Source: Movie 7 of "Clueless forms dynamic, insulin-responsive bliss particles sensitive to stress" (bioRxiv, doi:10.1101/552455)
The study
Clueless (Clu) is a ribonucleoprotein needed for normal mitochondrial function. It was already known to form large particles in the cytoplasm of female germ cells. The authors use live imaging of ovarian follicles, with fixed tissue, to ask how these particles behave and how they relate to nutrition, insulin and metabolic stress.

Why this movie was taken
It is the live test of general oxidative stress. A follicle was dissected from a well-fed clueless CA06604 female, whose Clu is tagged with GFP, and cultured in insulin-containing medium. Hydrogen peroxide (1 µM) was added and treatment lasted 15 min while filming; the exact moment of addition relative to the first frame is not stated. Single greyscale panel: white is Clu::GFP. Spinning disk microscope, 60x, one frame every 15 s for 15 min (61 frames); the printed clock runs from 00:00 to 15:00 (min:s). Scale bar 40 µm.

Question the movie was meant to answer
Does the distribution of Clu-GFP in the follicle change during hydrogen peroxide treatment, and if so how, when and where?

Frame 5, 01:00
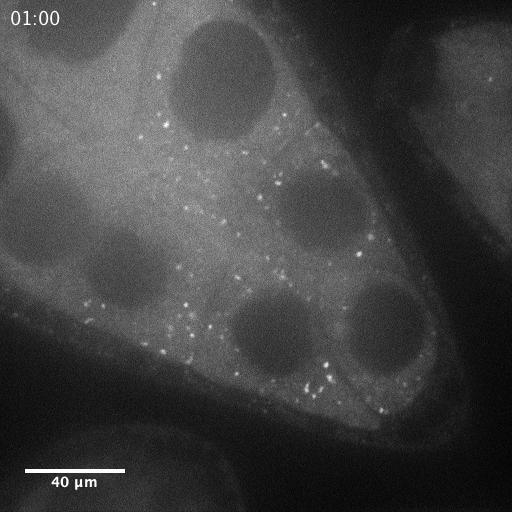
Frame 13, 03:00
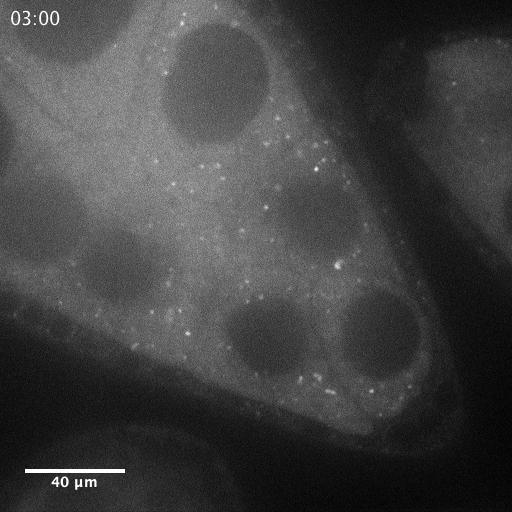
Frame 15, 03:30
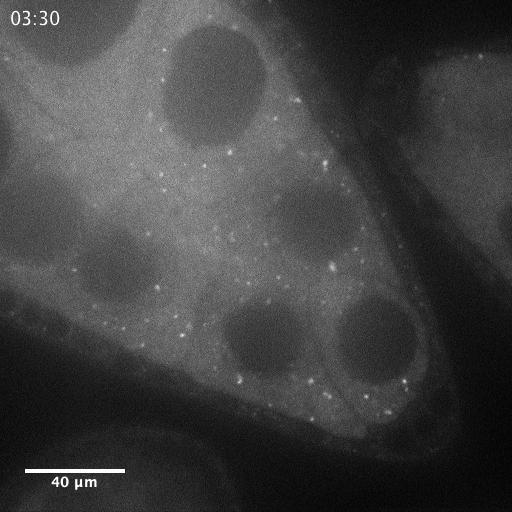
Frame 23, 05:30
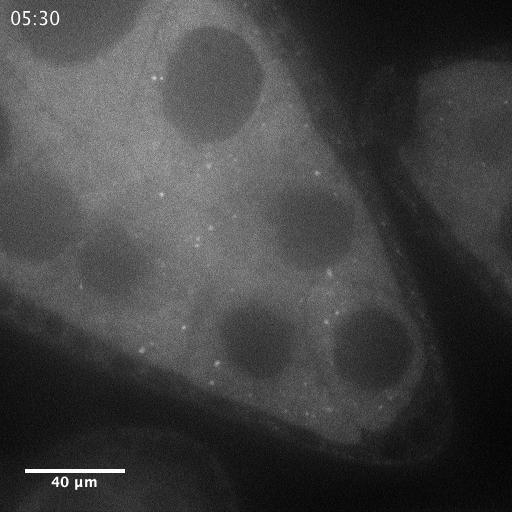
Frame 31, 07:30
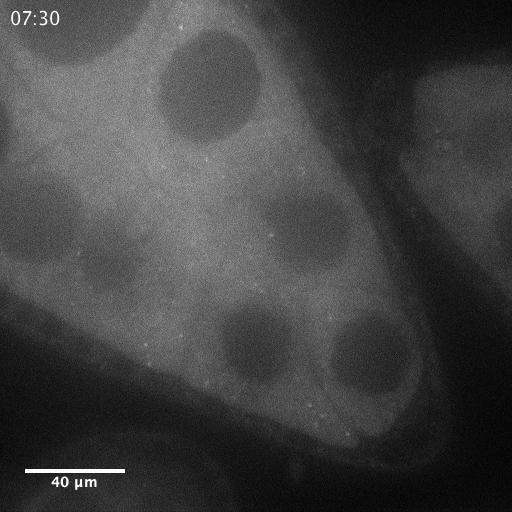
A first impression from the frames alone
Clu particles vanish within a few minutes after a quiet period, while the diffuse pool stays. Seen: earlier counts give about 55 to 65 clearly visible particles in the plane up to 03:00, 50 at 03:30, 36 at 04:00, 20 at 05:30, 6 at 07:00 and 4 at 09:30, with no recovery by 15:00. The diffuse Clu::GFP shows no matching loss, and cytoplasm around well-outlined nuclei is just as empty. Inference: Clu is released rather than degraded. A delay followed by a steep shared decline looks more like a threshold being crossed (scavenging capacity used up, or a signalling or translation switch) than slow independent erosion. The addition time is unknown, so the delay may be only delivery time. Known: classical stress granules usually assemble under oxidative stress, so the opposite response suggests a different kind of body.

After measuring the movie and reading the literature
Clu particles vanish within minutes of peroxide treatment
In one fly egg chamber treated with hydrogen peroxide, nearly all bright Clu protein particles disappear within about ten minutes, as the authors themselves report; whether the first three minutes are truly quiet cannot be settled from this movie.

What cannot be tested comes first: there is one treated follicle in one plane, with no matched vehicle control, no z-stack and no stated moment of addition. The movie shows what happens, not why.

Nurse cells of a well-fed fly hold bright particles of the ribonucleoprotein Clu. During peroxide treatment automated counts fall from about 97 at 0:30 to 52 at 4:00, 19 at 7:00, 12 at 9:30 and 2 at 15:00, without recovery. All five regions counted lose them, and so does the neighbouring follicle, which had few. The same detector finds persistent particles in Movies 1 and 4 and new ones in Movie 6, so it can see both persistence and gain.

Focus drifts, but does not explain the whole loss: surviving particles do not broaden, and hiding this many would take a large blur. Bleaching is unlikely, since the diffuse signal barely changes.

The 'quiet period' is unsettled. Total particle brightness is already down 30% by 3:00, which suggests early fading hidden by counting above a visibility limit. Yet individual spots followed between frames do not dim significantly before 3:00 (45 of 80), and do so only later (42 of 60, p=0.002; not significant in the 21 longest tracks). Bright spots around the steadiest-focused nucleus also hold, in small numbers. Nuclear edges soften during those minutes, and colcemide Movie 4 loses bright spots at a similar early rate without peroxide. Early fading and a true delay both remain possible. Loss does accelerate after 3:00, but arrival of peroxide would produce this as readily as a threshold, and regional timing is too imprecise to test for a shared switch.

The steady diffuse pool does not show release. Particles held only about half a per cent of the signal in the plane, so release and destruction would look alike. Release is likelier because the paper finds Clu protein unchanged after starvation and not decreased in SOD2 mutants, though neither is acute peroxide.

The source paper reports this dispersal, shows stills at 0, 5 and 10 minutes that look like this movie, and contrasts the particles with stress granules and P bodies. If its zero is clock 00:00, its 'five minutes' for the start is late: over half the particles have gone. A 2025 paper repeats the effect in nine follicles at 2 mM and blocks it with cycloheximide, pointing to a role for translating ribosomes.

The loss is real and already in print. Only a time curve from one follicle is added; the delay and the threshold remain unproven.

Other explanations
1. Quiet delay, then a cell-wide threshold or switch: about 25%. For: faster log rate after 3:00; delayed or sigmoid count curves beat an immediate exponential; linked spots dim significantly only after 3:00 in the larger track set. Against: aggregate brightness falls earlier; delivery time gives the same shape; regional half-times too imprecise to show synchrony (tip 0.6-4.6 min). This movie cannot separate delay, delivery and switch.
2. Focus drift as main cause of the full loss: about 4%. For: all four nuclear edges measured soften; no z-stack. Against: spots do not broaden; 21.8 to 1.4 spots beside the steadiest-edged nucleus. As cause of the early brightness fall: quite possible, about 50%.
3. Bleaching or phototoxicity: about 3%. Against: diffuse level nearly flat; Movie 1 keeps 82% of spots over 201 exposures; cycloheximide-protected follicles. Laser settings unknown.
4. Degradation of Clu: about 10%. The diffuse signal cannot exclude it.

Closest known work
Nearest: PMC12136168 (opened in passages; J Cell Sci 2025). Same tag, tissue and effect: 2 mM peroxide disassembles Clu particles in 93% of nurse cells (9 follicles); cycloheximide prevents it. Differs: 2,000-fold higher stated dose; no time course in the passages read. What is left as new is only the count-versus-time curve of one follicle.
PMC11370489 (opened in passages): its preprint; puromycin disassembles particles within ten minutes, insulin withdrawal within 30.
PMC7196838 (opened in passages): mammalian CLUH granules increase on starvation and are not in arsenite stress granules; opposite nutrient response.
PMC9434235 (not opened; abstract opening only): imaging stress alters C. elegans germline RNA-binding protein phases; a reason to want a vehicle control.

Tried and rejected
My own first conclusion, that early fading disproves the quiet period: withdrawn after single-spot linking and local focus checks. Immediate exponential loss (worse fit). Focus blur as cause of the whole loss. Bleaching. Edge-to-centre or tip-to-base order: intervals too wide. Nuclear edge-width fits too noisy to use, and the 9:30-15:00 spot-width bin had implausible peaks. Rise of diffuse signal in one central box rejected as release: about ten times what particles could supply, and the germline mean does not rise. Linking caveats: fast particles are missed or mislinked and vanished ones drop out; on Movie 1 it gives no trend (123 of 244 dimming). Whether 1 uM is the true dose could not be resolved.

